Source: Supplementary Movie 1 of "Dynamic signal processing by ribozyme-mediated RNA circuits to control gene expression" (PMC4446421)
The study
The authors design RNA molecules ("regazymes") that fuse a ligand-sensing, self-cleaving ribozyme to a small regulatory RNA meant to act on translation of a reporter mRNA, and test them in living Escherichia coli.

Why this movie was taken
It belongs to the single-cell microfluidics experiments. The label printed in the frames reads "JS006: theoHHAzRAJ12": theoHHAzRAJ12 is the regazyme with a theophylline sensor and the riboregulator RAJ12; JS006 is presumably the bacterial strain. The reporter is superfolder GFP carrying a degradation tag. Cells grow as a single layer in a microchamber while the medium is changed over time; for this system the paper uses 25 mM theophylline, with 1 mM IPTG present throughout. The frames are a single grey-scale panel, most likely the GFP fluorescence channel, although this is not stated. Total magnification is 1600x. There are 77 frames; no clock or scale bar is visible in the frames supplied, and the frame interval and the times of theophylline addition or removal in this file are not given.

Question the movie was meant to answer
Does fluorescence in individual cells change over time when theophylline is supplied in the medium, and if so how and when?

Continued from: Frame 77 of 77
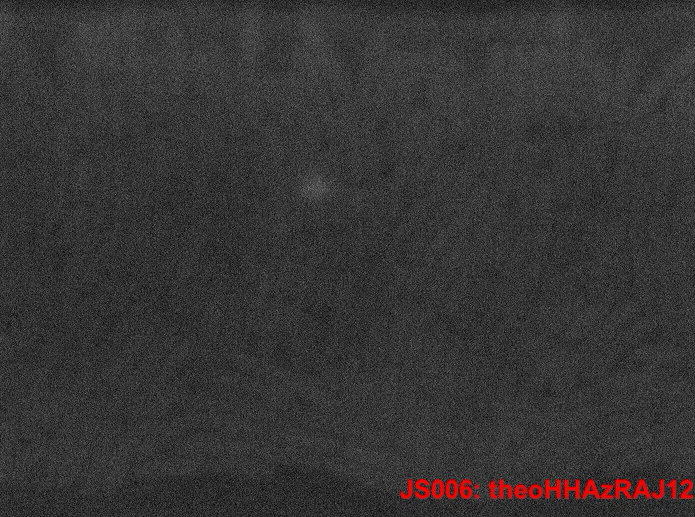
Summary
E. coli cells carry an RNA switch in which theophylline should promote ribozyme self-cleavage, freeing RAJ12 to open the leader of the reporter mRNA. Proteolysis of tagged GFP and dilution by growth should reset the signal. The frames give no minutes, so times are frame numbers.

A full layer of very faint rods is present from the start. Over about the first 20 frames it turns from lying across the chamber to files running between its open edges, with no induction; the dimming up to frame 33 is shared by the cell-free strip. "Theo ON" is shown at frames 34 to 38, 48 to 52 and 62 to 67. Each time the cells' light above the strip rises about threefold within two to four frames, then levels off in the second and third pulses. When the label goes (39, 53, 68) most of that light vanishes in one frame, returns to roughly half to two thirds within two to four frames, then fades toward its earlier level (by 47, 61 and 77). With theophylline the packing can be followed from frame to frame; without it the cells rearrange far faster, so the drug probably slows growth. The RNA steps themselves were never visible.

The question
The movie answers largely yes, if this is the GFP channel. Fluorescence rises with theophylline, beginning weakly in the frame where the label appears and clear one to two frames later, broadly together across the layer. It falls when the label goes and fades further over the following frames. Three repeats make chance unlikely and support a reversible response. The cell-free strip does not brighten with theophylline, so the light is in the cells; in the paper's second movie, by contrast, the medium itself brightens with aTc. A steady fixed spot, strip and layer edge argue against illumination or focus as the cause of the rises and drops.

The signal is weak. Without a clock, a confirmed channel or a control strain, the movie cannot give response times or prove RAJ12-dependent induction, because slower growth under the drug could also raise reporter or autofluorescence. No obvious non-responders appear, but a few rods are brighter, and at least one kept its light when its neighbours dimmed at frame 53.

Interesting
First, the cells hold signal after the label goes (41 to 43, 55 to 58, 70 to 73). Irreversible cleavage could give the switch a short memory through surviving RAJ12 and mRNA, but maturing GFP or slow washout would look similar. Confidence is good for persistence, low for its cause. Adding a tracer dye, blocking translation at withdrawal and measuring RNA decay would separate these.

Second, withdrawal causes a one-frame dip, at times to or below the level before theophylline, followed by a partial rebound. GFP turnover alone does not explain a rebound. A change in cell volume, growth or autofluorescence as 25 mM theophylline leaves is possible. Confidence is high for the dip, low for the cause. A constitutive fluorescent strain and a cleavage-dead ribozyme strain, with phase images, would test it.

Third, theophylline appears to slow growth: the layer stretches by roughly 3 to 10% per frame under the drug, but cells can hardly be matched between frames without it. Other E. coli work found little inhibition at 2 mM or less [PMC9927458]; 25 mM is far higher. Slower growth would weaken dilution and lift reporter without any RNA switching. Confidence is moderate. Measuring growth and promoter-matched GFP with and without theophylline would show how much of the rise is due to the switch.

